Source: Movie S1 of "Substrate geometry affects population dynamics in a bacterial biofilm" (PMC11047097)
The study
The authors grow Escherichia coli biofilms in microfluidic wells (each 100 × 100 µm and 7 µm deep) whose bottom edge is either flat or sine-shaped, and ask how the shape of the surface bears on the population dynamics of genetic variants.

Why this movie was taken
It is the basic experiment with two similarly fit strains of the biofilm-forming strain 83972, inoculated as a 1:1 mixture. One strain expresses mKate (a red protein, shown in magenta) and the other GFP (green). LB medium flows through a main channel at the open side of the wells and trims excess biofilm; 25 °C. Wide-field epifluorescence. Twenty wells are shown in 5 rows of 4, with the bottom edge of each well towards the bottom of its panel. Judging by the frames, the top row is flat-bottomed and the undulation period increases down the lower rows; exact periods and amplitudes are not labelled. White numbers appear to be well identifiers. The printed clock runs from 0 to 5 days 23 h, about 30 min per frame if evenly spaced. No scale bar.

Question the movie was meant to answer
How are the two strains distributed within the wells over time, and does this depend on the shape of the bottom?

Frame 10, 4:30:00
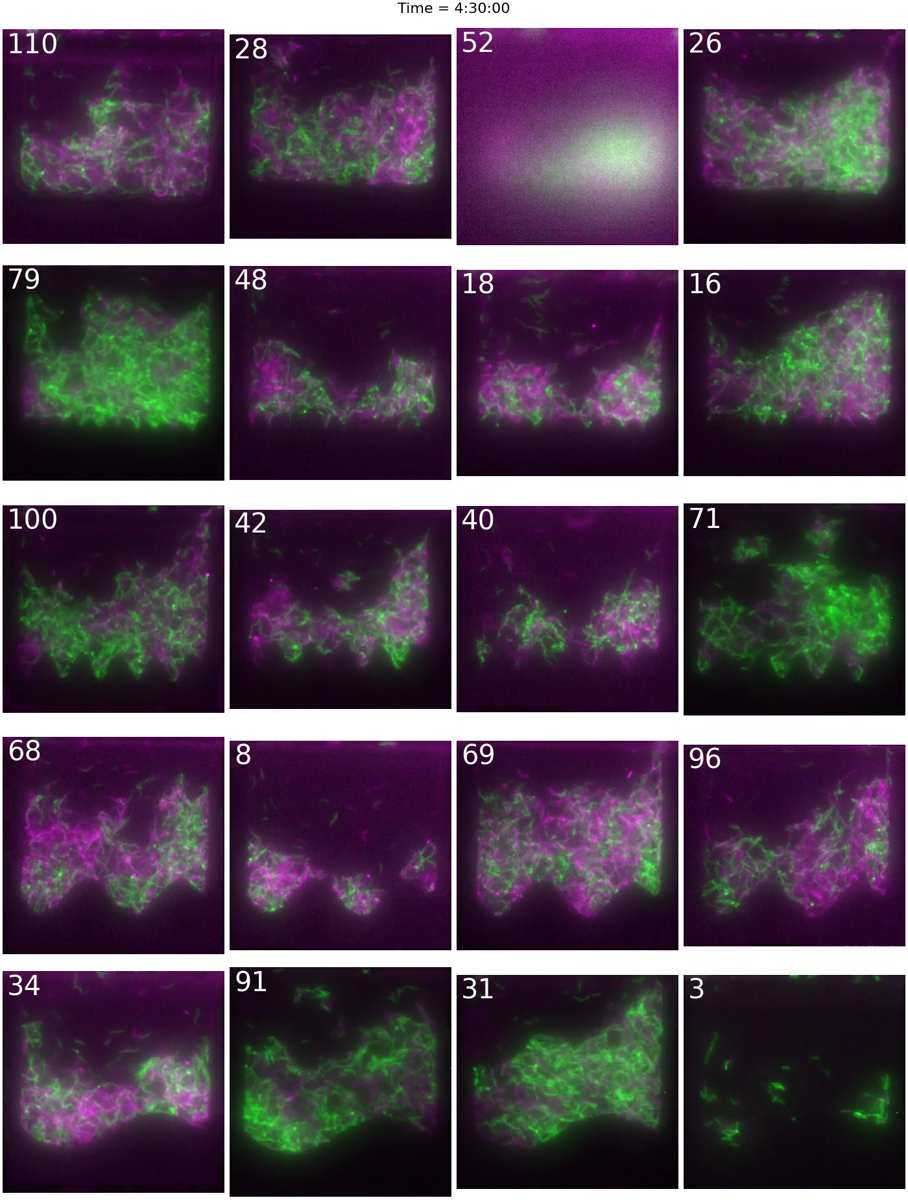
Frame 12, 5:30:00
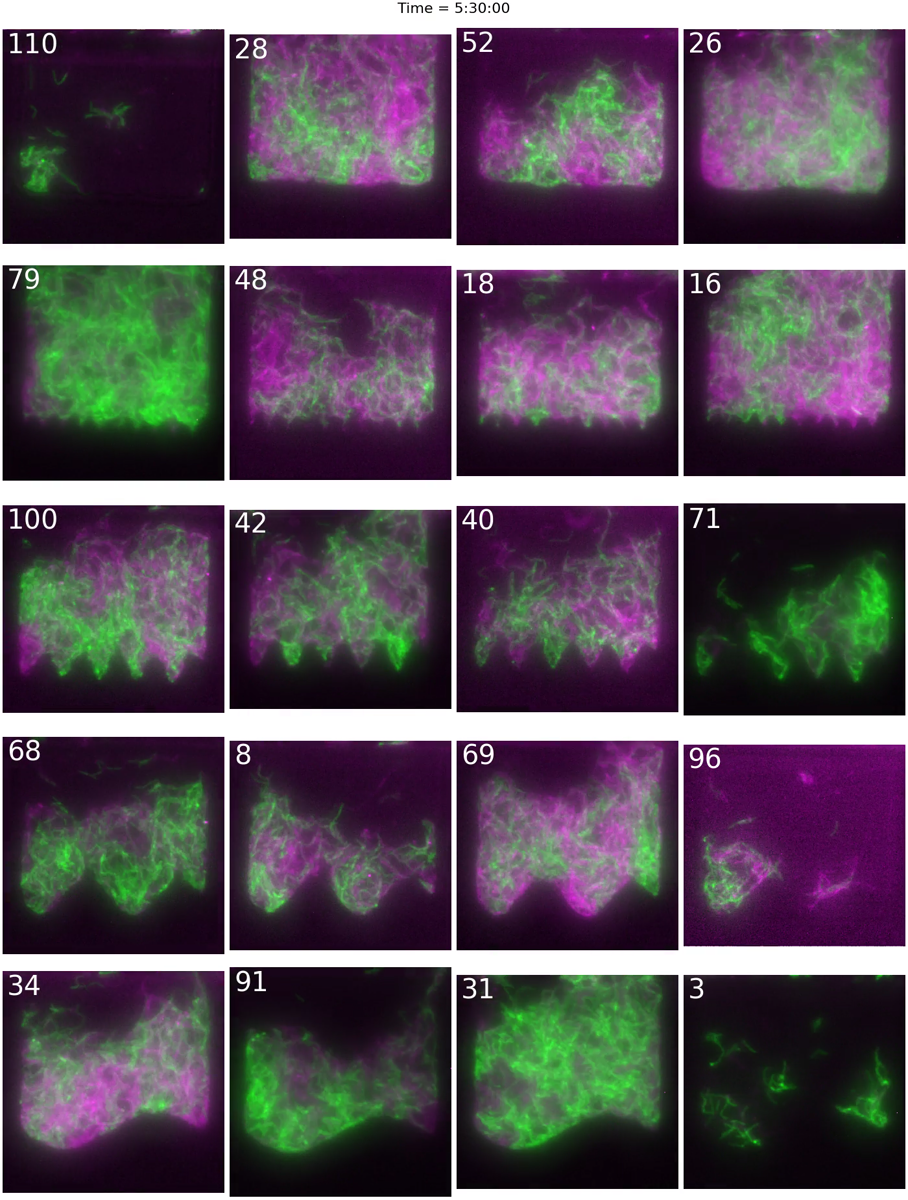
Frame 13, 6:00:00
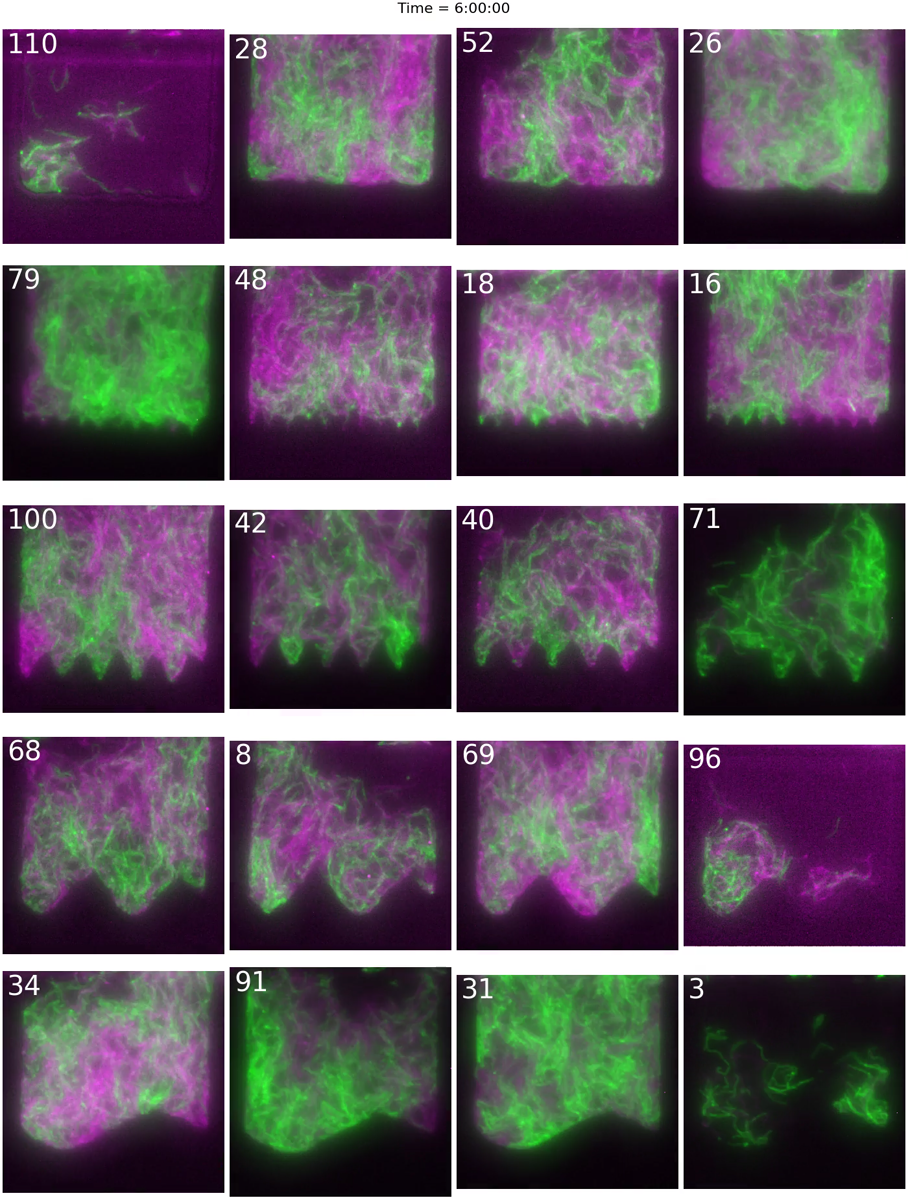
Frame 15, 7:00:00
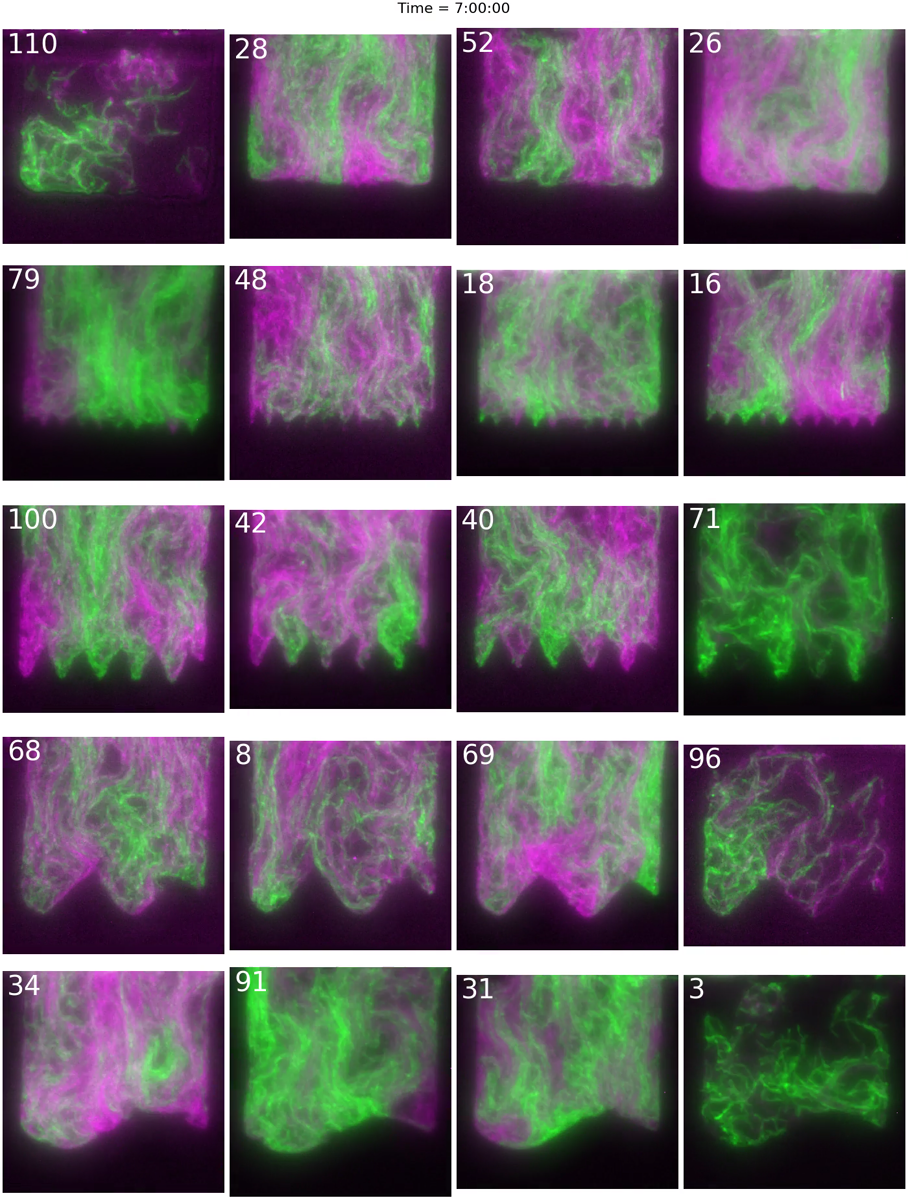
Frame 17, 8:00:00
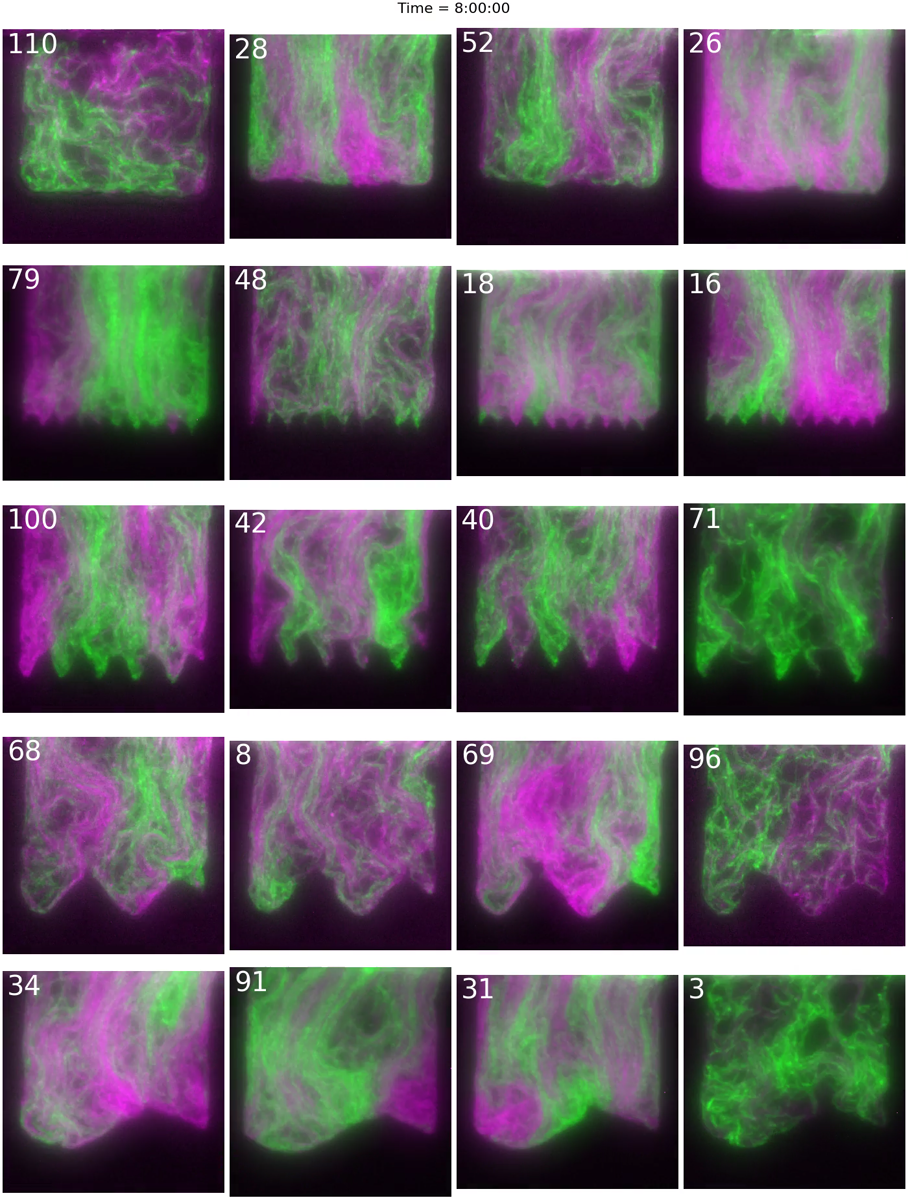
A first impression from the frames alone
Heavy early cell loss is followed by a long-lived tangled, void-bearing state even after the well has refilled. Seen: wells that lost many cells at 4:00-5:30 later keep coarse chains, loops and voids for many hours, well 8 until around the end of the first day, although it reached the mouth by about 7:00. Wells that kept most of their mat (26, 28, 79, 16) become smooth or striped by 7:00-9:00. Well 3 even goes from fairly smooth at 12:30 back to folded at 13:30-17:30. Filling a well, about one-hour doublings and outflow should erase initial density within hours, so the delay suggests history dependence. Inference: two mechanical states, a cohesive buckling chain network and a packed flowing state, with packing setting in only when growth outpaces loss through buckling and export. A change in chaining or adhesin expression is an alternative. Wells 18 and 40 lost about half their cover but packed early, and well 52 is tangled with unclear early loss, so the association is imperfect.

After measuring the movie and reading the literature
Torn young biofilms often stay tangled longer
In this one movie, 8 of 11 wells of E. coli biofilm that lost much of their area a few hours after inoculation took more than 10 hours to become smooth, against 1 of 9 that lost less, but slower regrowth may explain much of this and two separate states were not found.

The cause cannot be tested in this movie: intensities are rescaled in every panel, flow is not recorded on its clock, and there is no replicate or mutant that resolves chains. What follows is association in 20 wells of one experiment.

Four to five hours after inoculation nearly every well loses part of its young mat of chained cells, mainly from the open side. Eight of the 11 wells whose cover fell below 0.6 took more than 10 h to become smooth; one of the nine others did. Cover and smoothing time correlate at -0.75, and none of 5,000 shuffles within bottom type matched that. The relation holds in the 13 wells the reader did not name.

Much of the original claim must be narrowed. Among the 11 low-cover wells the amount lost does not rank with smoothing, and among the seven named wells the order reverses: 3 and 110, almost emptied, smooth before 48 and 52. Well 3 does not return from smooth to tangled; 12:30 is one hazy frame. Textures form a continuum, not two groups, though 20 wells give little power.

A second event was missed. At 8:30-10:30 the mats of 52, 48, 40, 71 and 68 thin at or lift from the floor and voids reopen. All five smooth late, against four of 15 others, including 8 and 96, which are slow without a clear lift. Loss and lift together account for 78% of rank variance, loss alone 56%. But all five are low-cover wells, the measure was chosen after seeing the frames, and its effect within low-cover wells depends on the cut (p 0.006-0.13). Fast pump bursts after 8 h of slow flow are a possible cause by timing only.

Delayed growth is the main rival. Each halving of cover goes with 2.9 h of delay (1.7-4.7), and Fig. S5D implies doublings of about 1-1.9 h, so the ranges overlap. A residual remains after alignment to refilling but is borderline without the lifted wells (p=0.054).

I favour a graded legacy of tearing, at about even odds. In Movie S2 one well regrows and recovers within five hours, which gives no support. The passages and figures I read, S2 and S5 included, do not report the loss, the tangled phase or the lift. Disruption shaped by earlier history is known (PMC5460265); what is left as new is the link from early tear to slow compaction here.

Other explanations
(a) Growth delay alone: fewer cells, so later packing (about 35%, raised). For: refill and smoothing times go together (0.81 at the 0.07 texture cut). Fig. S5D shows growth of about 0.36-0.73 per h at 20 h in this experiment, so doubling about 1-1.9 h depending on position. The delay per halving of cover, 2.9 h (1.7-4.7), or 2.7 h (1.4-4.2) in unlifted wells, overlaps that range, and area understates cell loss. Against: residual after refill alignment, borderline once lifted wells are removed.
(b) Two discrete mechanical states (about 5%). Against: texture at 8-14 h is a continuum; one Gaussian beats two by BIC at all six times (n=20, low power).
(c) Focus or display scaling as the main cause (under 5%). Panels are rescaled (peak 255 throughout in 19 of 20 wells) and single frames are hazy (52 at 4:30; 3 at 12:30), but chains and voids are seen directly for hours. Haze from thick, packed wells probably exaggerates smoothness.
(d) Altered chaining or adhesin expression (about 5% as main cause): untested.
(e) Position: well number against smoothing 0.29, p=0.22; not excluded, since growth falls along the channel.

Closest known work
PMC5460265 (opened at passages; nearest): an air bubble tears P. aeruginosa films and the pattern of holes follows earlier matrix deposition, called 'memory'. Same: earlier history shapes mechanical disruption. Left as new: in confined E. coli wells, the extent of an early tear goes with how long the regrown mat stays tangled. PMC11047097 (source, opened): same wells, buckling and adhesion, no loss or recovery analysis found. PMC6533293 (opened at passages): chaining B. subtilis buckles, folds and can lift; no flow, loss or refilling. PMC12844980 (abstract only): S. aureus growth, exodus and regrowth under flow, by coverage. PMC13674858 (abstract only): lanes in open-ended channels, no tearing in the abstract.

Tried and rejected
Plain contrast texture gave way to a stripe-insensitive one; a first script ran out of memory. The mouth-gap measure of a check missed gaps visible in wells 48 and 52, so its null was discarded; the replacement void measure found the known 4:30-5:30 loss in 19 of 20 wells (well 3 had already emptied). Void at 9-11 h against smoothing (0.70) overlaps with texture and was dropped for floor lift. Bimodality, founder number and position gave no support. Lift within the low-cover wells depends on the cut. No repeated frames.

